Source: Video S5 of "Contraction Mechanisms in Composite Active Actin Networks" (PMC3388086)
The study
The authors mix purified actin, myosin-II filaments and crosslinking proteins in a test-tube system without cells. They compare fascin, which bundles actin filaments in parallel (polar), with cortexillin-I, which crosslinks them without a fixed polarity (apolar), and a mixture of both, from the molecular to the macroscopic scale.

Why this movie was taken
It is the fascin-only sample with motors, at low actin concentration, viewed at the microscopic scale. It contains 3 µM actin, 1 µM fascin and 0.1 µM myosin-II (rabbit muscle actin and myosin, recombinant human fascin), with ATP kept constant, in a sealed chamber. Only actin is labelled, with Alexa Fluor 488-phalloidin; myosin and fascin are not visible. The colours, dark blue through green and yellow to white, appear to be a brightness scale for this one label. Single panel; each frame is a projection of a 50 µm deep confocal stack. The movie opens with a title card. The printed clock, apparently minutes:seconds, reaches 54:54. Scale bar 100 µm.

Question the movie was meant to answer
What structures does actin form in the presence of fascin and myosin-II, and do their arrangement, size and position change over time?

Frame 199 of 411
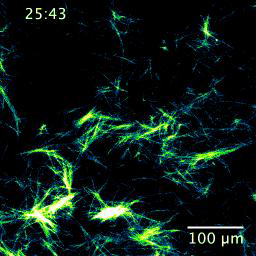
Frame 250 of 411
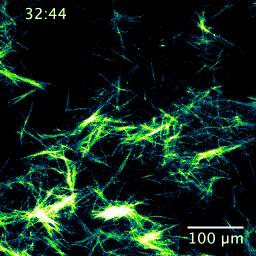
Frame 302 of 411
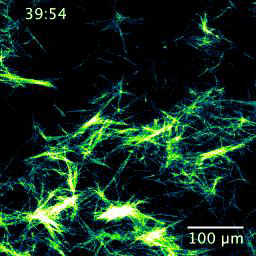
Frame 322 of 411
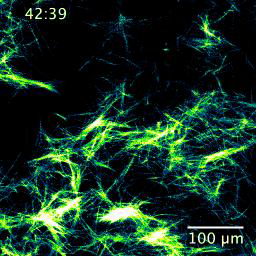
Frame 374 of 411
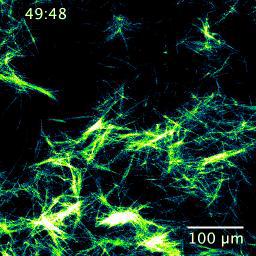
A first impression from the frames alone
Actin objects with no visible links stop moving along with the linked network, which argues against balanced tension as the only cause of arrest. Seen: after about 22:33 a speck only a few micrometres across, with no visible strand to anything, stays almost in place for about half an hour. It moves only by roughly the same small drift as the chain and spindle. The isolated upright cluster and faint star do likewise. Known: a free particle of this size in aqueous buffer should wander visibly over tens of minutes or sink. Inference: the arrest includes objects that cannot be held by the visible bridges. They may rest on or stick to the chamber wall, or sit in a continuous actin mesh too thin to see that gelled at 20 to 25 min. The notes list balanced pulls and settling as equal options; this favours a shared support. An invisible elastic background would change how force transmission between 'separate' clusters is understood.

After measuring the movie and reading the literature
"Isolated" actin speck formed on a visible strand
Of three actin objects that seemed unconnected yet stopped moving, one is clearly tied to the network by a visible strand and another, a tiny speck, was formed on such a strand, so their arrest alone does not show an invisible gel or sticking to the chamber wall.

The first reader saw a tiny speck, a compact cluster and a faint star stop moving along with a linked actin network, although nothing seemed to hold them, and inferred a shared support. The arrest is real. The isolation holds for at most two of the three objects, and nothing here tests what bears the load.

The speck stays as two dots of fixed orientation from frame 176 to the end. Over frames 255-408 it drifts (1.7,7.9) pixels where the network below predicts (1.4,6.5). Relative to the nearby upright cluster it moves about a tenth as much as an assumed free particle. Small objects in that zone lost within 41 seconds fall from 59% to 0-6%. But the onset is later than stated: in frames 205-255 the speck went left while the network went right. Over 83-second steps its motion is not reduced by subtracting the network's motion, so the sharing is slow and approximate.

Of the three objects, the upright cluster is clearly tied to the network at a strict threshold in 4 of 4 windows; the star in 1 of 4, with a small gap; the speck in none. Its origin matters more. At frames 165-173 a thin strand runs from the star cluster, and the speck condenses at its end. Coverage toward the star is 85-100% at frames 166-178, against 3-40% in an empty direction, then fades. An arm of the upright cluster later reaches within a few pixels. The movie's compression erases faint signal in blocks.

I favour thin links, partly below the display floor, at about 50%. In 4 of 6 late windows the speck follows the upright cluster more closely than the network; in two, and over the whole period, it does not. Wall contact is a serious rival at about 30%: separate blobs also stop in 2 of 2 other microscopic movies, though casein was present and one blob kept creeping. A gel across the whole field is unlikely, because bundles still swing through the dark left side; a local one is not excluded.

The reader is right that visible bridges alone are not a full account, but the idea is in print. The source suggests a background network for slowing with age, and the group's earlier paper says connectivity is higher than can be seen. What is left is the history of one speck. Raw z-stacks would decide between wall and strand; balanced tension is neither shown nor excluded.

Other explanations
1. Resting on or sticking to a chamber wall (about 30%, may combine with links). For: in S3 and S7 (2 of 2) blobs separated by dark gaps also stop at about 15-20 min; 40-frame (5.5 min) residual MSD falls 77 to 1 and 351 to 1 um2. The speck's gradual loss of links fits too. Against: casein was added against surface interaction, which does not stop settling; an S7 blob appearing at frames 172-190 crept about 20 px (35 um) in y by frame 400; S5 objects and network slid several px past each other in 205-255. Not decided: no z data. 
2. Continuous gel across the field (about 10%). For: the paper invokes a background network for age slowing, in cortexillin. Against: a long bundle on the left swings through the dark region at frames 205-258 (about 7 px in 10 frames at 230-240) and another flops at 306-348, so that zone is fluid; the text says no single filaments are seen with fascin. A gel near the speck only is not excluded. 
3. Free diffusion (<3%): MSD about ten times too low against the upright cluster, four to five times against the network, under assumed size and viscosity. 
4. Stage drift (part of the common motion; does not explain the loss of relative motion). Codec-held blocks may make faint objects look stiller (remaining few per cent).

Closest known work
Nearest opened: PMC3162599 (passages; same group, actin/fascin/myosin-II, 1 uM actin). It says 'the connectivity between the structures is higher than can be seen', reports remote structures moving together for about 30 s, and suggests adding a background network for weak but far-reaching connectivity. Same: coordinated motion of visibly separate structures through unseen links. Different: transient pulses, not a half-hour arrest. PMC3388086 (source, opened): age slowing attributed to a background network, in cortexillin. Left as new: only the history of one speck, formed on a strand that faded. Searches 26-29 and 33-35 found no closer paper; the group's 2011 Nature Materials paper was not in the index.

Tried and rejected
Whole-field rigid rotation at 205-255: an affine fit on all patches gave a nearly pure 2-degree rotation, but a fit to the lower network alone gave 1.4 +/- 0.3 degrees and missed the speck by about 3 px. 10-frame increments: speck residual against the network (3.2 um2) was no smaller than its raw motion (3.1 um2), so short-term co-motion with the network is not shown. Low-threshold connectivity: uninformative because half the area is filled. S7 blobs as clean landings: they kept creeping. Spindle phase correlation: jumps and saturation. Repeated frames: only the title card.

